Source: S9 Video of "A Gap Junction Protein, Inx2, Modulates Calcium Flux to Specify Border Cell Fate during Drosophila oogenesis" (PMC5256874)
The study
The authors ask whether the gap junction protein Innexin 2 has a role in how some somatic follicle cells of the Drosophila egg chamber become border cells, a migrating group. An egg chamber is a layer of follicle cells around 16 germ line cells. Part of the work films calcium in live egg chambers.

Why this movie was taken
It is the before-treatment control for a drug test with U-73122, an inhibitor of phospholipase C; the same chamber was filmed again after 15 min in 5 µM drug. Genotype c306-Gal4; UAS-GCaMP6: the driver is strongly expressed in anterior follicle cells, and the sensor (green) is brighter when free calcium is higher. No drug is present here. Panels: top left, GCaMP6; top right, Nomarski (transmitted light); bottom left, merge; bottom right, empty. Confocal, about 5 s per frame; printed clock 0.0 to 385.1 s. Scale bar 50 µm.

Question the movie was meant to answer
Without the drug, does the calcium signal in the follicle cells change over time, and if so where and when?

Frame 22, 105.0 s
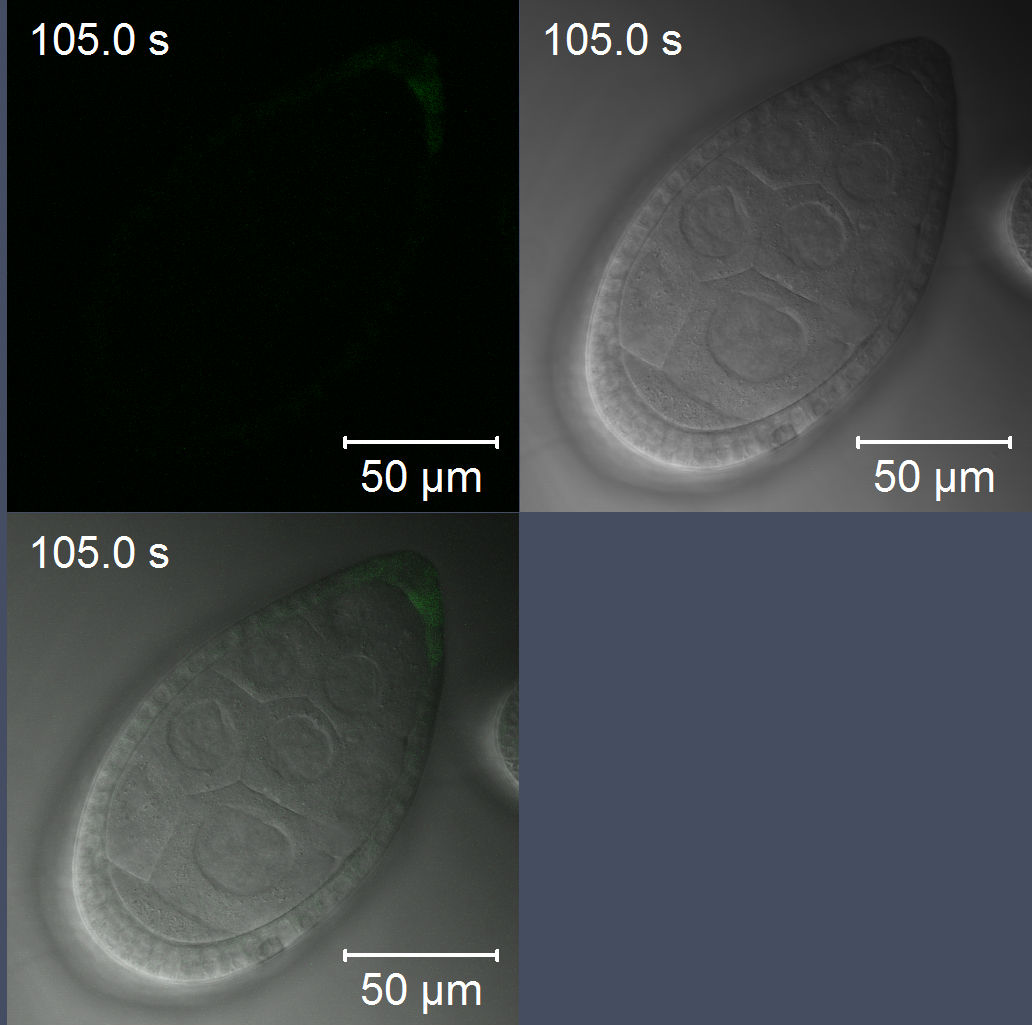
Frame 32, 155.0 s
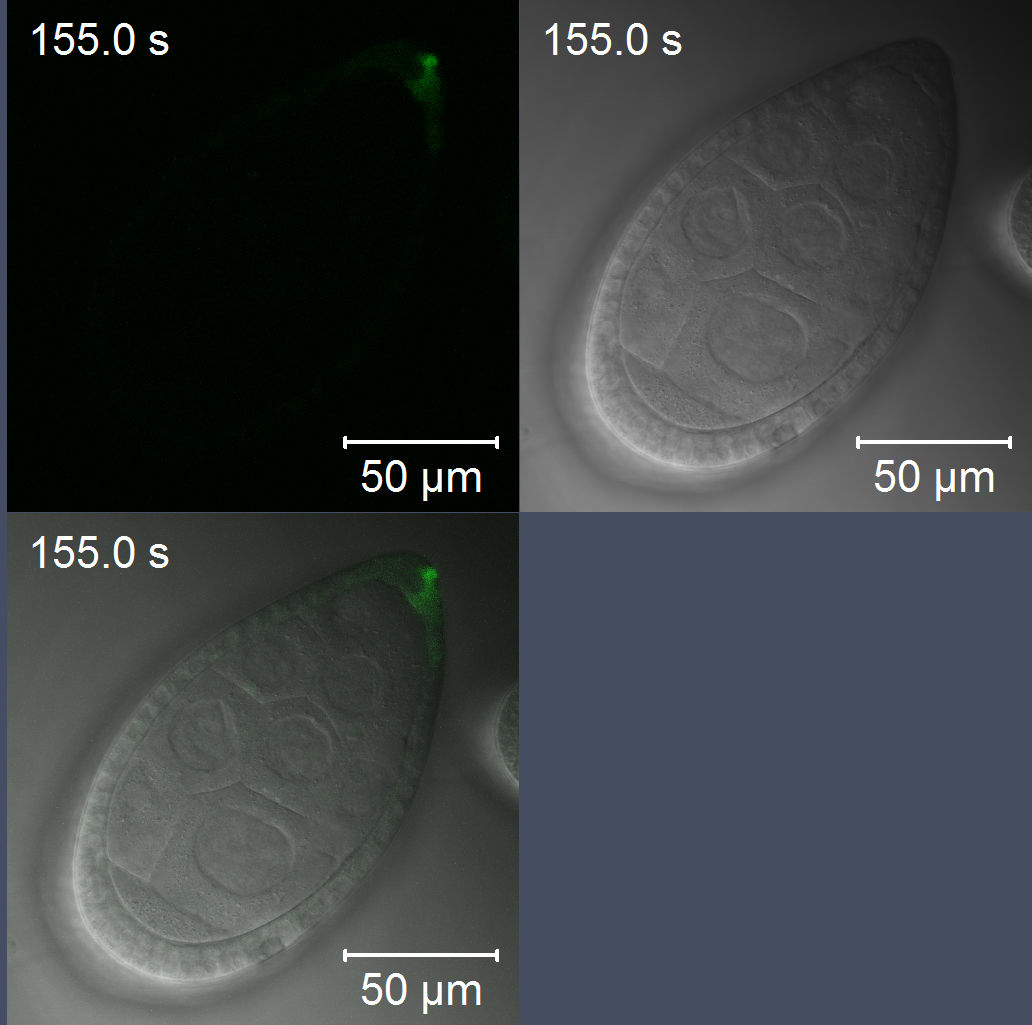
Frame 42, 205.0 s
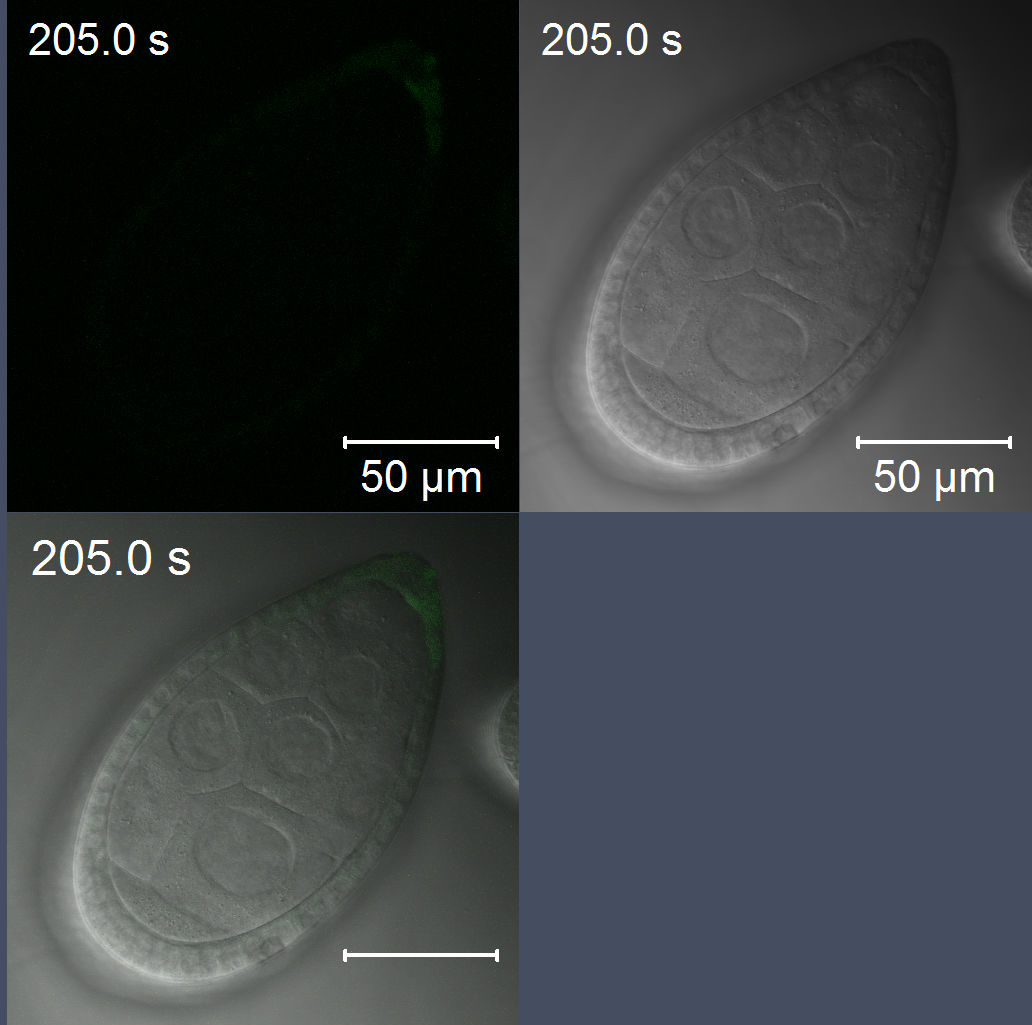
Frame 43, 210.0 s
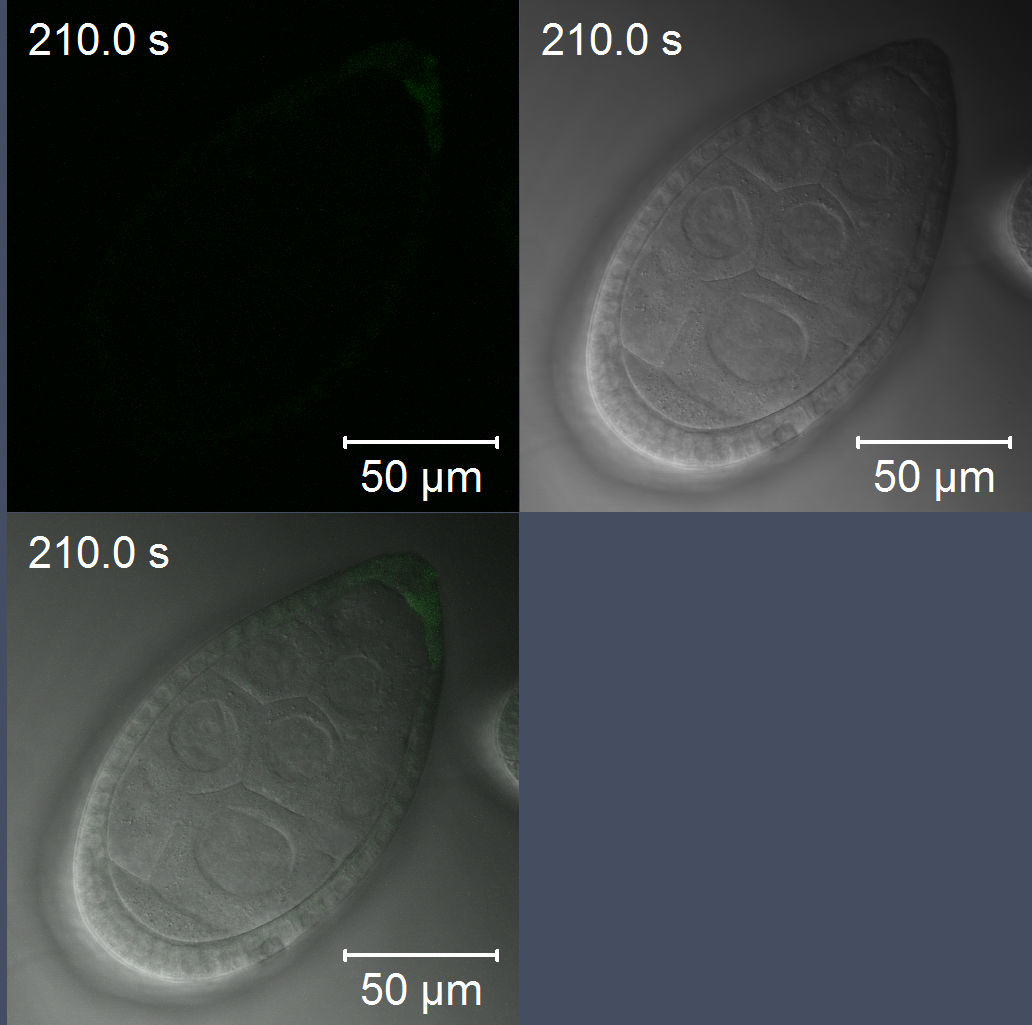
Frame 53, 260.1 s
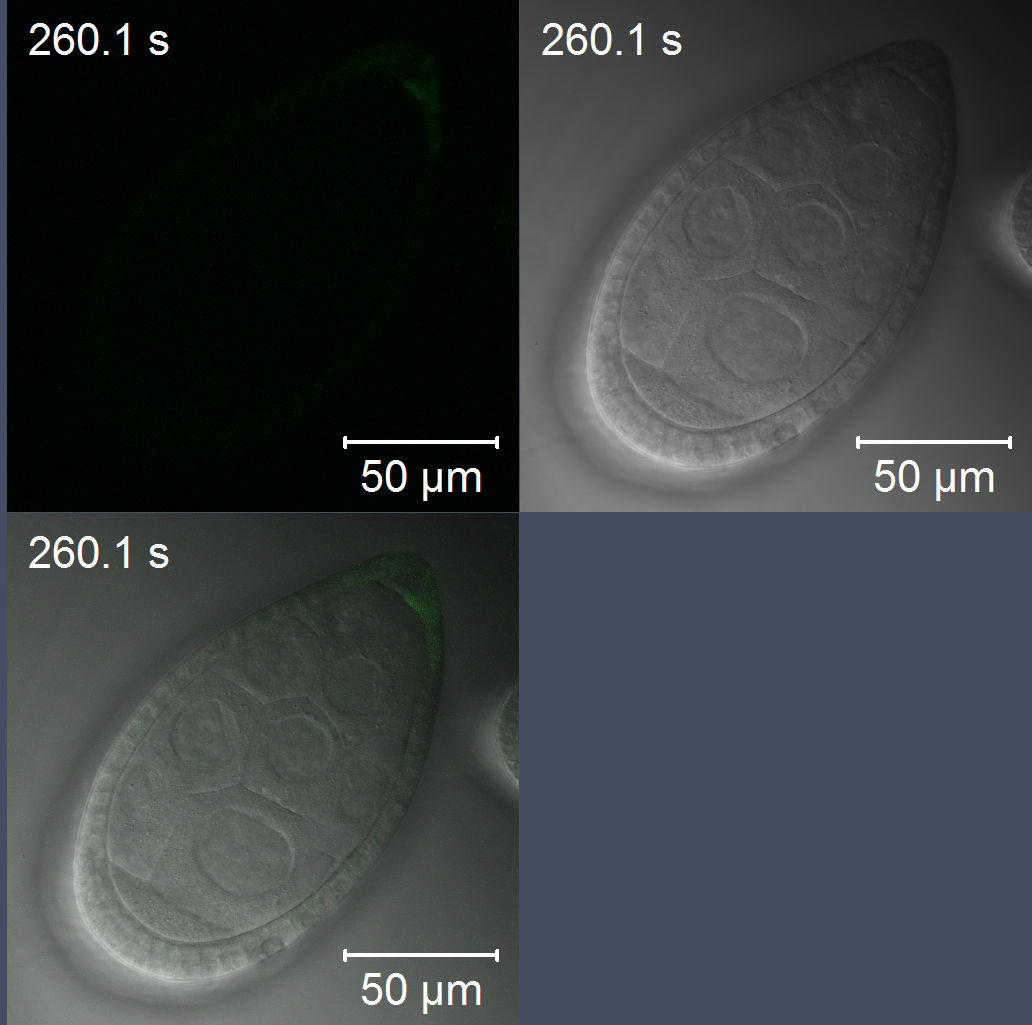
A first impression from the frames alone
The tip cell flares twice about 30 s apart, and only the first flare is followed by a rise toward the flank. Seen: the spot brightens at 145 s. At 150 s the strip and the nearest edge of the flank rise, and the rise fades with distance. The second flare, at 175 s, stays in the spot. Established: gap junctions can pass IP3 and calcium. Inference: passage may need a large or long enough release, or the coupling or the flank's readiness may have changed within 30 s. The strip could instead be a process of the same cell, and the second flare is also weaker, so a simple dose effect may be enough. This is a small repeat test of coupling in the same place, which bears on the Innexin 2 question.

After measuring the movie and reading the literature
Brief second calcium flash fails to spread
In one fly egg chamber a small spot near the front flashed with calcium twice about 25-30 seconds apart, and only the first, brighter and longer flash was followed five seconds later by a rise beside it; a single brightness threshold fits both flashes, so no change in the connection between cells is needed.

One spot in one untreated egg chamber flared twice, and one of the two flares was followed by a rise beside it. That is seen. That the rise crossed between cells, or depends on Innexin 2, is untested: there is no membrane marker, frames are 5 s apart, and the knockdown movie has no paired flare.

The compact spot, about 5 µm across, lies beside the anterior tip. At 145 s it lights up almost alone. At 150 and 155 s a strip below it and the facing edge of the flank rise too, fading over about 8 µm. At 175 s the spot flares for one frame without that extra rise.

The extra rise is not glare or movement. The strip's share of the spot's brightening doubles from 0.29 to 0.64 with separate error ranges while the spot gains 16%, the spot's free edge is sharp, and the tissue moves no more than 0.1 pixel.

The two flares were not equal tests. The second is a bump of 20 grey levels on the tail of the first, 43 above rest for one frame; the first reached 65 and stayed near it for three. The strip's share at 175 s (0.27) matches the opening frame of the first flare. One fixed rule, with an extra response above a spot rise of about 54, fits both flares, in strip and flank edge alike. That fit was made after the fact and rests on two frames, so it shows only that no change of state is needed.

Several measurements count against a simple dose reading. The response is not proportional, and a lagged linear rule fails. In S3 a cell's long flare fills an adjoining limb and its brief one does not, although both are nearly equally bright, so brightness alone cannot serve there. In S7 a briefer second flare fills the adjoining part more than the first. So of two other cells tested, one agrees and one disagrees. A smaller rise also appears on the side away from the flank.

The strip may be a process of the tip cell, since it ends at a notch in the flank cell's outline. A graded rise does enter that outline, but overlap in depth could explain it.

With the PLC inhibitor the same chamber shows no flare. The paper describes spread between neighbours and shows only this movie's opening flank flare, in S5 Fig C. Spread versus confined spikes governed by a threshold is known in the wing disc, as is a proposed refractory period. What is new is one pair of flares. I put size or duration at 60% and a use-dependent gate at 6%.

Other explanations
1. One cell: the first flare filled its own process, the second stayed local (about 45%; this is about where the signal went and can hold together with the leading account). For: the strip ends at the notch in the flank cell's outline; flares in S3 and S7 start in a core and fill an adjoining part later. Against: a graded rise enters the flank's outline, and one factor covers the same flank region at 0-60 s and 150 s; overlap in depth could mimic both. 
2. Refractory receiver or reduced coupling (about 15%, of which 8% is a use-dependent gate on coupling). For: not excluded. Against: the fixed threshold fits without it. 
3. The strip makes its own short transient that happened to follow the spot (about 15%). For: one-frame flares exist. Against: falls within 5 s in adjoining tissue. 
4. Spill or display artefact for 150-155 s (under 5%): ratio doubles while the spot gains 16%. Spill may account for 145 and 175 s. 
5. Movement (under 2%): at most 0.1 px. Focus change (under 5%): control boxes flat.

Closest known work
Nearest opened: PMC8601605 (passages): wing disc, single-cell spikes versus multicellular transients, set by PLC activity relative to a threshold and by gap junctions. Same: spread or no spread from a threshold in a coupled sheet. Different: tissue, and successive flares of one spot are not compared in what I read. 
PMC5256874 (source, opened): spread between anterior follicle cells needs Inx2; no comparison of successive flares found. 
PMC5317010 (opened, passages): wing disc waves and confined spikes; proposes a refractory period, perhaps IP3 receptor inhibition. 
PMC8330916 (opened, passages): same group, follicle and nurse cell calcium; no paired-flare comparison in passages read. 
PMC11032476 (opened, passages): lymph gland, recurring gap-junction-dependent calcium communities. 
PMC2928752 (abstract only): astrocyte model of IP3 passage. 
Left as new: only the one pair of flares in anterior follicle tissue, one followed by spread and one not.

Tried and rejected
First difference maps were cropped below the tip and mis-scaled; redone. Spill as whole explanation: rejected for 150-155 s. Simple proportionality and a one-frame-lag linear rule: both fail. Factor decomposition as proof of cell borders: rejected, factors mix in space. Nomarski outlines: no border resolved. Polar cell identity of the spot: unmarked, left open. Inx2 dependence: no paired flare in S4, untestable.

